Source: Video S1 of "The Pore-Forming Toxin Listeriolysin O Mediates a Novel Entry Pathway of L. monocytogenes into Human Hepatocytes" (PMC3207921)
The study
The authors work with listeriolysin O (LLO), a pore-forming toxin secreted by the bacterium Listeria monocytogenes, and ask what it does to cultured human HepG2 cells (a hepatocyte line) and whether it plays a part in bacterial entry. One assay images live cells with or without LLO, and with or without extracellular calcium, which cells use to reseal damaged membranes.

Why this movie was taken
It is the no-toxin control for the calcium-free condition. HepG2 cells are kept on the microscope stage at 37°C, pH 7.4, in calcium-free buffer; no LLO is listed for this movie. The buffer contains ethidium homodimer, a dye that cannot cross intact membranes, but this is the phase-contrast channel, so dye signal is not shown. Single panel, 100X objective, printed label "Calcium Free". The methods give one image every 10 s for about 40 min, which does not match the 115 frames, so the frame interval is uncertain. No clock or scale bar.

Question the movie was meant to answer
How do HepG2 cells look and behave over time in calcium-free medium without the toxin?

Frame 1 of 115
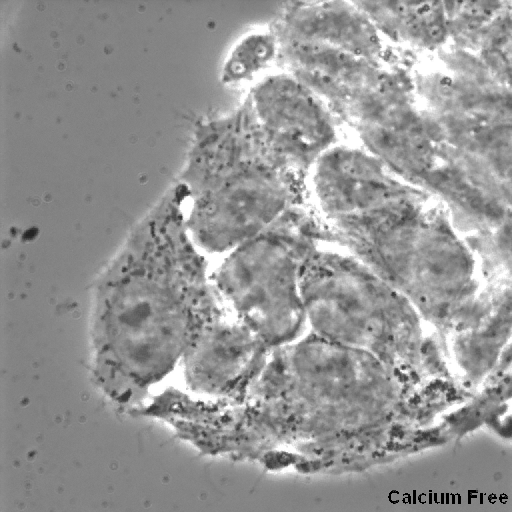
HepG2 cells, a hepatocyte-derived line, grow as a cohesive epithelial island, and here they still hold together in one, with closely packed cells and a continuous, smoothly curved free margin. Such islands are normally joined by E-cadherin, whose extracellular domains need calcium to stay rigid and bind their partners. Calcium also serves repair: in wounded cells, calcium entering through the breach triggers membrane trafficking that removes or reseals the damage. LLO makes such breaches, so this toxin-free movie asks what calcium withdrawal does by itself, to adhesion, shape and membrane integrity.

At this point the cells look intact and spread. The large cell at the island's edge has a flat nucleus with dense nucleoli, and dark granules and short rods, probably lipid droplets, lysosomes and mitochondria, crowd around it rather than dispersing into a swollen, cleared cytoplasm. No obvious blebs rise from the margin, where fine filopodia or retraction fibres still reach onto the substrate. One small, rounded cell with vacuole-like inclusions clings to the edge.

Bright seams separate many neighbours. They could be clefts opening as cadherin contacts weaken, bile canaliculus-like spaces, or simply phase halos where thick cells meet; one frame cannot decide. Dye exclusion cannot be judged in this channel.

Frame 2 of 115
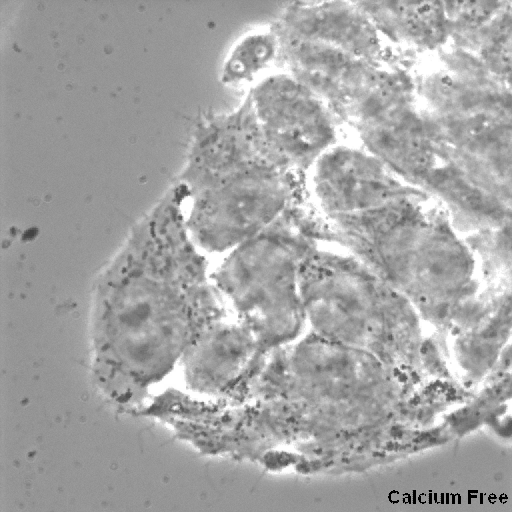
The cells keep their shapes and contacts over this single interval, while small organelles shift inside them. Between the curved cell and its lower neighbour in the island's interior, and in the granule-rich cytoplasm around the large edge cell's nucleus, individual dark granules have changed position relative to one another, although the clusters stay where they were. Such small, unequal displacements fit a mix of motor-driven transport and jostling in a fluid cytoplasm; two frames cannot separate these, and a slight focus change also makes some granules and fine fibre-like lines appear or fade.

The bright seams have not measurably widened, the nuclei and nucleoli keep their form, and the free margin neither retracts nor blebs. So over this step there is no sign of junctions pulling apart or of cells swelling. That is too short a time to rule out slow cadherin loosening, which in other epithelia develops over minutes after calcium removal.

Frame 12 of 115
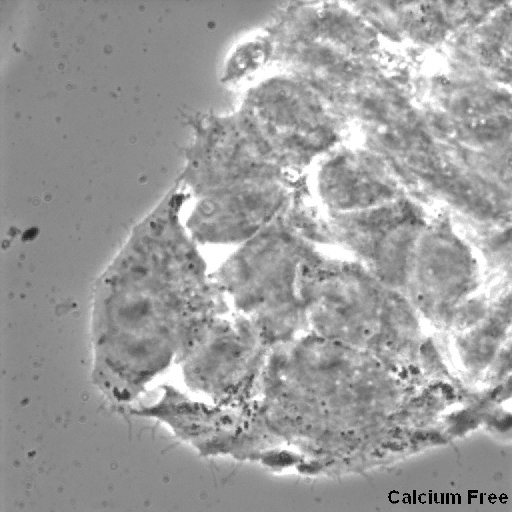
The island is remodelling its contacts locally rather than coming apart. At the corner where the large edge cell meets two interior neighbours, a Y-shaped cleft that was already there at the start reshapes into a compact, straight-sided triangle: the arm running toward the edge cell's upper tip thins while the upper neighbour's lower border straightens, so the gap changes shape more than size. Its persistence argues for a real intercellular space, although steep cell edges also strengthen the phase halo. Actomyosin tension pulling borders straight around weakened cadherin contacts would probably produce this; fluid shifting within a canaliculus-like lumen is an alternative.

Other contacts exchange in both directions. The spindle-shaped gap to the right of the triangle thickens, while the bright seam below the elongated upper cell breaks up and fades, and the seam along the edge cell below the triangle becomes narrower and broken.

Between the edge cell's lower corner and the dark marginal cell below it, a smooth, rounded, organelle-poor body becomes distinct by about frame 9 and stays. It is probably a bleb, where membrane lifts off the contractile cortex and cytosol fills it; a thin lamella or loose vesicle would look similar. Nuclei and nucleoli remain recognisable, and the cells show no general swelling or widespread blebbing.

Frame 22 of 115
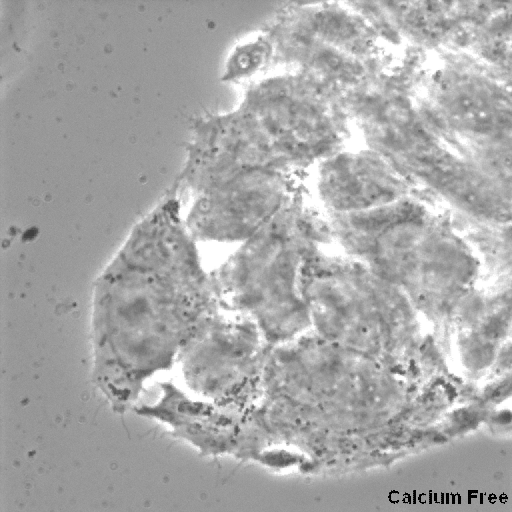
The cells keep redistributing their contacts, with some borders loosening and others tightening, and the island does not disperse. The triangular space beside the large edge cell keeps its shape but enlarges by about a fifth, so neighbours there are still drawing apart slowly. Cortical tension probably still exceeds the remaining adhesion at that corner.

Loosening also shows deeper in the island: the lower border of the central cell, previously broken, gradually becomes a nearly continuous bright outline, and the small cell below it is more clearly rimmed. A narrow streak also appears and persists between the elongated upper cells. These fit partial cadherin release with slight rounding of cell edges, but focus drift could strengthen some outlines. In contrast, the spindle-shaped gap to the right of the triangle shortens, and the cleft at the edge cell's upper tip narrows.

In the small rounded cell at the upper margin, the two vacuole-like inclusions move closer together, so that cell is also changing internally. The edge cell keeps its nucleus, nucleoli and spread margin, and no cell visibly swells, so there is no morphological sign of lysis from calcium loss alone.

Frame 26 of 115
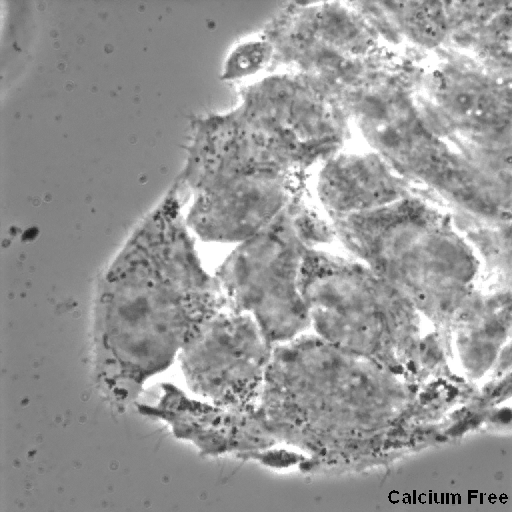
The junctions keep giving way in places while the cells stay intact. The spindle-shaped gap to the right of the triangle, which had been shortening, reverses: step by step it lengthens along the border between its neighbours into a cleft with a sharp, tapered tip. Its gradual extension begins before the late focus change, so it is probably a real separation, with weakened cadherin bonds peeling apart under cortical tension. Above it, the pocket between the upper cells also becomes more angular, consistent with tension drawing its borders straight. The triangle beside the edge cell now holds a similar size, which suggests a local balance there.

Dark granules and short rods suddenly stand out in nearly all cells in the last frame, but this comes with a focus and contrast shift and does not show new granule formation. It also softens the edge cell's margin, so retraction there cannot be judged. The bleb-like body between the edge cell and the marginal cell persists and does not grow noticeably. Nuclei remain recognisable, and no cell clearly swells.

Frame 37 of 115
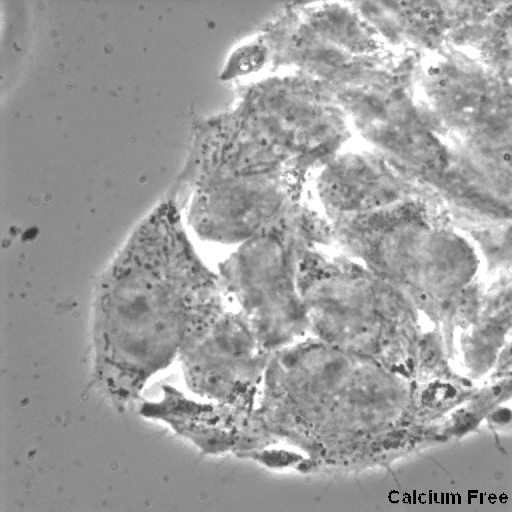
The island is redistributing its gaps rather than steadily opening. The edge cell separates again from its upper neighbour along much of their shared side: the link between the cleft at its upper tip and the triangular space, which had thinned to a thread, thickens by about frame 31 into one curved channel, and the neighbour's lower border becomes more rounded. Cortical tension probably rounds cells along weakly adherent borders. A slit also brightens between the small lower cell and its large right-hand neighbour, while the crescent beside the rounded cell farther right broadens.

Other borders close. The bright seam below the elongated upper cell disappears by about frame 35, and the seam between the small lower cell and the central cell fades late in the interval. The cleft right of the triangle splits, so its earlier peeling was at least partly reversible. Cells probably spread or slide back over one another there; because focus is steady after frame 27, these closures are unlikely to be purely optical.

Rod-shaped organelles, probably mitochondria, remain distinct in the edge cell, and its nucleus shows no obvious swelling. The bleb-like body beside the marginal cell persists without spreading. Calcium-free medium is still compatible with intact-looking cells.

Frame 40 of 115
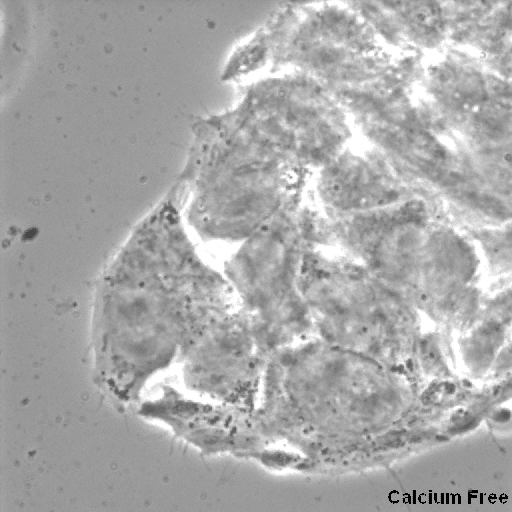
The cells largely hold their arrangement, and the one candidate for further separation is along the border between the edge cell and the central cell. The triangular space stays nearly constant until the last frame, then gains a narrow tail that runs down this border to the bright spot at its lower end. Cadherin contacts may be unzipping from the corner under cortical tension. But the tail appears in a single step together with a focus change, so it could equally be an existing cleft coming into view; it needs to persist before it counts as peeling.

The same focus change makes the edge cell's rod-shaped organelles fade while fine fibres at the free margin sharpen, as if the plane moved toward the substrate. The fading is therefore not evidence of mitochondrial fragmentation or loss. The slit beside the small lower cell stays open, and the shortened cleft right of the triangle does not re-extend. Nuclei remain recognisable, and no cell swells or forms a new bleb, so there is still no morphological sign of lysis.

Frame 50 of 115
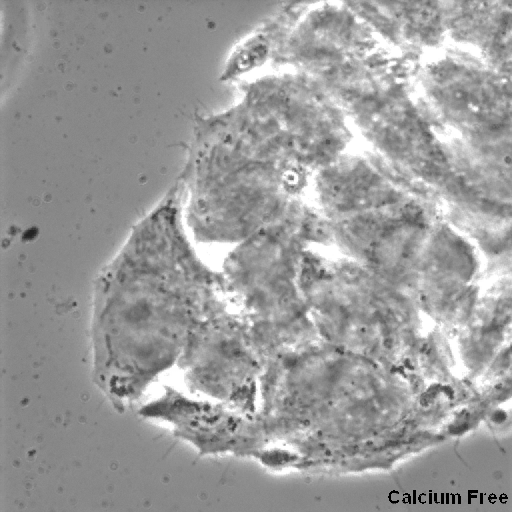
The island's free margin is pulled slightly inward between fixed points while its interior junctions keep exchanging gaps. The lower border, already shallowly scalloped between spikes, gains a sharper corner farther along, some corners continuing into fine fibres on the substrate, and the edge cell's outer side looks more angular. The displacement is small: most of the outline hardly moves. It fits cortical actomyosin drawing the margin in while integrin-based anchors hold; those anchors may also weaken, since integrins need divalent cations.

The tail between the edge cell and central cell does not persist, so the earlier unzipping there was probably a focus effect. The cleft right of the triangle re-extends, so separation there remains reversible. The central cell's far border first sharpens into a continuous seam, then breaks up and fades, probably partial re-contact, though focus also shifts. The triangle and the slit by the small lower cell persist.

Granules in the small lower cell and in the edge cell's lower corner gather into tighter clusters, though contrast adds to this. In the small upper edge cell the two vacuole-like inclusions now touch. The bleb-like body by the marginal cell is harder to separate from its bright gap after the focus change. No cell visibly swells.

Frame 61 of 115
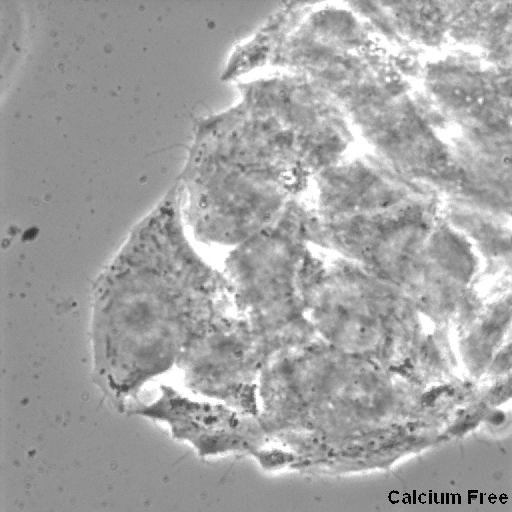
The marginal cells stay under tension while a long-standing bleb-like body persists. In the gap between the edge cell's lower corner and the dark marginal cell below it, the smooth, rounded, organelle-poor body present since early in the movie is distinct again as focus allows. It is probably a bleb, where membrane has detached from the contractile cortex and cytosol fills it, though blebs in other cells usually retract within minutes, so a thin lamella or loose vesicle held in the gap is a serious alternative. One lasting local protrusion does not indicate lysis, and dye entry cannot be judged here.

The marginal cell's free border becomes more deeply notched, with fine fibres still running out from its points, so tension probably exceeds adhesion between anchors. In the same edge cell corner, the dark organelle cluster rearranges from an open ring into a line.

Interior contacts keep exchanging: the triangle narrows as the upper neighbour's border bulges into it, and the cleft to its right thins. In the small upper edge cell the two touching vacuole-like inclusions become one bright structure by frame 56, probably by fusion, and this then dims, partly with focus. Nuclei remain recognisable without obvious swelling.

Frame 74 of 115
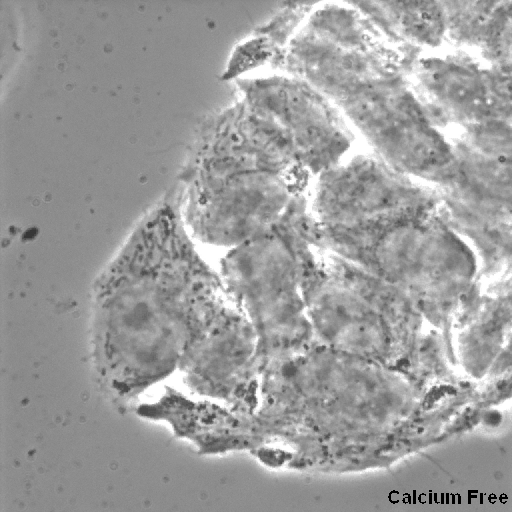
The island reopens a border that had earlier closed, as cells round against their neighbours without dispersing. Below the elongated upper cell, where a bright seam had faded by about frame 35, a new patch of cleft brightens near the far end of the border from about frame 67 and gradually lengthens until it nearly joins the angular pocket. Because this starts before the late sharpening of focus, it is probably real peeling of weakened cadherin contacts under cortical tension. A seam also develops between the central cell and the small cell beside the edge cell, running from near the triangle toward the slit below; unlike the transient tail seen earlier, it emerges over several steps. The triangle persists, while the cleft right of it and the channel at the edge cell's upper tip narrow, so separation is still being exchanged rather than accumulating.

The bleb-like body by the marginal cell, present since early on, fades between about frames 68 and 74, while that cell's tip becomes blunter. A bleb may have been retracted by the reassembling cortex, but focus could hide it. In the small upper edge cell only small vesicles remain where the large vacuole-like inclusions were, even in sharp focus. Rod-shaped organelles reappear in the edge cell, supporting focus as the cause of their fading. Nuclei remain well defined and no cell visibly swells.

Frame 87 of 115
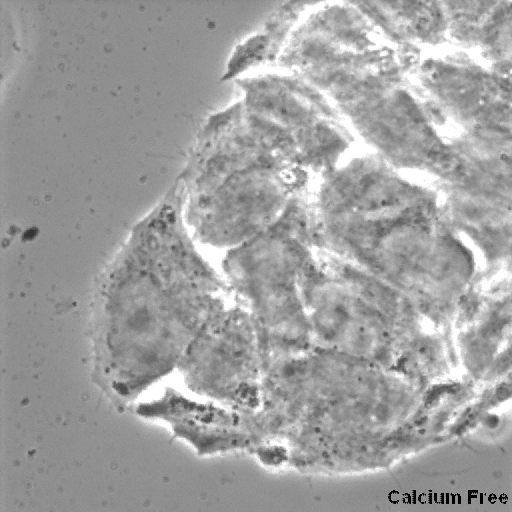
Separation concentrates at one interior border while others close up. Between the elongated upper cell and its lower neighbour, the line of peeling widens into a lens-shaped space, roughly trebling in area before levelling off around frame 85; it is already growing before focus shifts, then persists. Cortical tension is probably rounding the cells along weakened cadherin contacts, with remaining adhesion holding the two ends; fluid filling a canaliculus-like lumen would look similar. Just below, a slit gradually strengthens within the same group. By contrast, the channel at the edge cell's upper tip stays thin and beaded, and the cleft right of the triangle, beside the vacuole-rich patch, loses brightness and blurs, so total gap area hardly changes.

At the upper free margin, the concave border below the small edge cell, present since much earlier, becomes straighter-sided with a dark fold along it, probably a thin part of the cell shortening between anchors. The small edge cell itself becomes a flatter spindle whose remaining vesicles are no longer visible. The slit beside the small lower cell shortens, and the seam from near the triangle fades to a patch, though focus may contribute to both.

Organelles blur in many cells at once, which is focus, not loss. Nuclei remain recognisable and no cell swells or blebs.

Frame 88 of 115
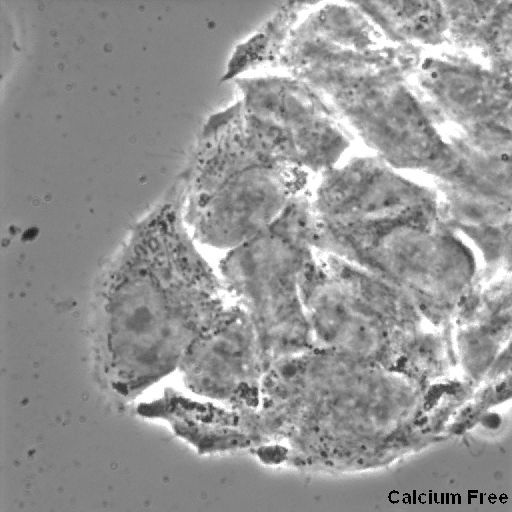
The cells show no clear change in shape or contact over this single step. The lens-shaped space below the elongated upper cell keeps its length and tapered ends, and the triangle beside the edge cell and the notched upper margin also hold. Since the lens stays open with crisp borders when focus sharpens, it is more likely a real intercellular space than a blurred halo, with the remaining adhesion at its ends still resisting cortical tension.

The sharper plane brings back granules across many cells at once, along with rods and curved, loop-like organelles, probably mitochondria, above the edge cell's nucleus. This supports focus as the cause of their earlier blurring. The slit beside the small lower cell is again more continuous, and the cleft by the vacuole-rich patch is better defined, so the shortening and broadening I described there were probably at least partly optical.

The edge cell's nucleus keeps compact, distinct nucleoli, and no cell newly swells or blebs.

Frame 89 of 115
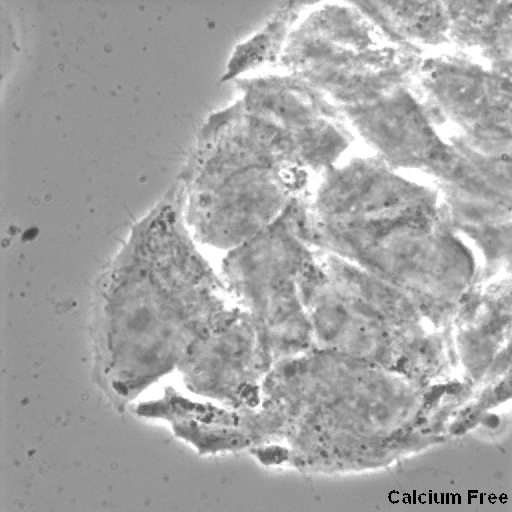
The cells hold their shapes and contacts over this single step, so the pull of cortical tension and the adhesion that remains stay close to balance on this timescale. The lens-shaped space below the elongated upper cell, the branched gap next to it and the triangle beside the edge cell keep their outlines even though the focal plane has shifted. That strengthens the reading of these as real intercellular spaces, whereas the thin slit beside the small lower cell looks weaker again and remains too focus-dependent to count as closing.

Granules, the edge cell's rods and its nucleoli all pale together while fine fibres along the free margin sharpen, as expected if focus moved toward the substrate; this is not organelle loss or nuclear change. Those fibres, probably retraction fibres or filopodia, show that the margin still has substrate attachments beside its concave notches. No cell newly swells or blebs.

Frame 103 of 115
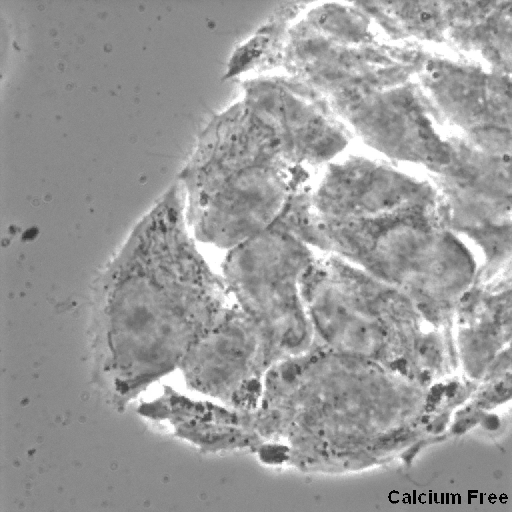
The island's interior adhesion thins further at one border without giving way. The broad bridge between the lens-shaped space and the branched pocket beside it narrows while the focal plane is fairly steady, until by about frame 98 only a thin dark strand crosses between them. That strand stays visible through frame 103, so a last attachment still holds that end of the lens, probably under cortical tension concentrated on a small set of cadherin contacts. Around the small lower cell, the slit also extends step by step into a curved seam running toward the island's lower cells. Earlier brightening there was focus-dependent, but this progression makes real loosening more likely.

The dark marginal cell is remodelling fastest. Between its tip and the next spike its border draws in to a deep notch by about frame 99, with long fibres left on the substrate, and a pale, rounded, organelle-poor body fills this notch by frame 103, probably a second bleb or a thin lamella. Farther along the lower margin, a dark, pointed projection with a fine trailing fibre emerges, consistent with retraction around a remaining anchor. The upper margin's concavity looks straighter.

Granules and thread-like organelles sharpen late because focus changes. Nuclei remain distinct, without obvious swelling or widespread blebbing: cells loosen but do not look lysed.

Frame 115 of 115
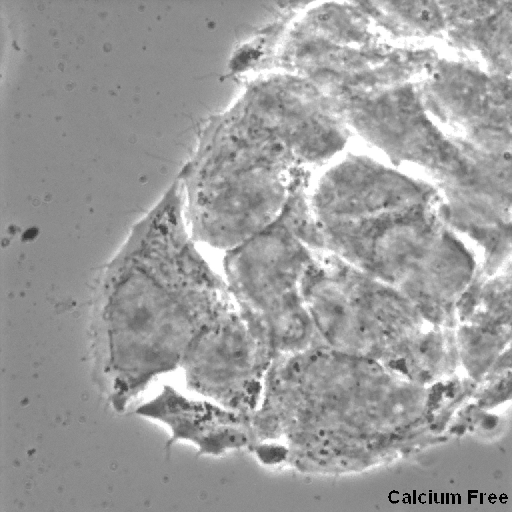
The marginal cells show the balance of tension and adhesion most clearly. In the dark marginal cell below the edge cell, the pale body in the notch beside its tip disappears by about frame 111 as the border fills back out, then the lower border is drawn into arcs between short dark spikes, each trailing a thick fibre. Actomyosin contraction between remaining substrate anchors, which leaves retraction fibres, probably drives the arcs, and the refilling shows that it is reversible. At the opposite end of the free margin, the small upper edge cell pulls back its pointed tip and leaves a thin stalk with a terminal knob, while its dark granules pack together. The pointed projection farther along the lower margin disappears, probably pulled in.

Inside the island, the triangle extends a seam along the edge cell and between the small lower and central cells. It lengthens over several steps, unlike the earlier transient tail, so real peeling is likely. Meanwhile, the curved seam beside the central cell weakens in its lower part, though focus may contribute. The thin strand between the lens and the branched pocket still holds and looks sharper.

By the end, calcium-free cells have rearranged their contacts and contracted locally, yet they stay attached, with recognisable nuclei and no general swelling or widespread blebbing. Dye exclusion is not shown in this channel.

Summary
HepG2 cells form an epithelial island held together by cell-cell contacts, normally including calcium-dependent E-cadherin, while actomyosin tension pulls cells and margin inward. Without calcium, this balance may shift toward tension. Timing is uncertain: 115 frames last about 19 min at 10 s per frame, or about 40 min if they span the stated duration.

The island starts cohesive, with bright seams already present (frame 1). A Y-shaped cleft beside the large edge cell reshapes into a triangle by frame 12, enlarges slightly by frame 25 and rejoins an upper cleft by frame 37. The seam below the elongated upper cell fades by about frame 35, reopens from about frame 67 and widens into a lens-shaped space by frame 85; only a thin strand separates it from a neighbouring pocket from frame 98 to the end. Other gaps shrink as these grow, so total bright gap area inside the island does not rise and falls slightly. The lower margin, shallowly scalloped early, is pulled in locally, by less than a fifth of the edge nucleus's width. A bleb-like body beside the dark marginal cell lasts from about frame 9 to 70, and a second appears around frames 102–107. The small upper edge cell loses its vacuole-like inclusions, flattens and withdraws its tip.

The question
Without toxin, the cells stay attached and intact-looking throughout: the edge cell's nucleus and nucleoli are recognisable in frames 1, 26, 88 and 115, and there is no general swelling, widespread blebbing or detachment. They are not static: contacts are exchanged, partly reversibly, and the margin contracts locally. The paper's dye-channel movie for this condition, probably of the same field, shows only a faint diffuse background and no nuclear ethidium signal, whereas with LLO in the same medium nuclei light up strongly. In the matching LLO phase movie, gaps between cells fill, cytoplasm clears, nucleoli become dense and blebs form. Shifting gaps and scalloped edges are therefore poor signs of LLO damage, whereas swelling with gap loss is informative. These changes cannot be firmly attributed to calcium loss: in the one LLO movie not labelled calcium-free, the island already has a scalloped margin with fibres before toxin is added.

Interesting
1. Neighbouring borders open and close at different times, and one closes before reopening as the lens. Cadherin density, residual calcium or local tension may differ between contacts, or some gaps may be fluid-filled canaliculus-like lumens. In other epithelial lines, an hour of calcium depletion internalises junction proteins and forms contractile F-actin rings, and both need intact microtubules (PMC1444913). I am fairly sure of the larger gaps, less of the thin slits. Test: image tagged E-cadherin and a canalicular marker during calcium removal and return, with and without a myosin inhibitor.

2. The margin retracts between persistent points and sometimes fills back out (the marginal cell, frames 99–115). Contraction may exceed adhesion between integrin anchors. I am confident of the scalloping, moderately of the cause, and unsure that it needs calcium loss. Test: tag paxillin, measure traction, inhibit myosin, and vary magnesium and calcium separately.

3. Dark granules in the small lower cell and near the lower margin are scattered early but form compact clumps by frames 50–115; a cluster in the edge cell's corner first spreads, then regathers. Lysosomes or lipid droplets may be gathering, perhaps by microtubule transport or as cells contract. I am moderately sure of the clustering, since focus varies, and unsure of identity. Test: label both organelles, take z-stacks, depolymerise microtubules, and compare with calcium-containing buffer.

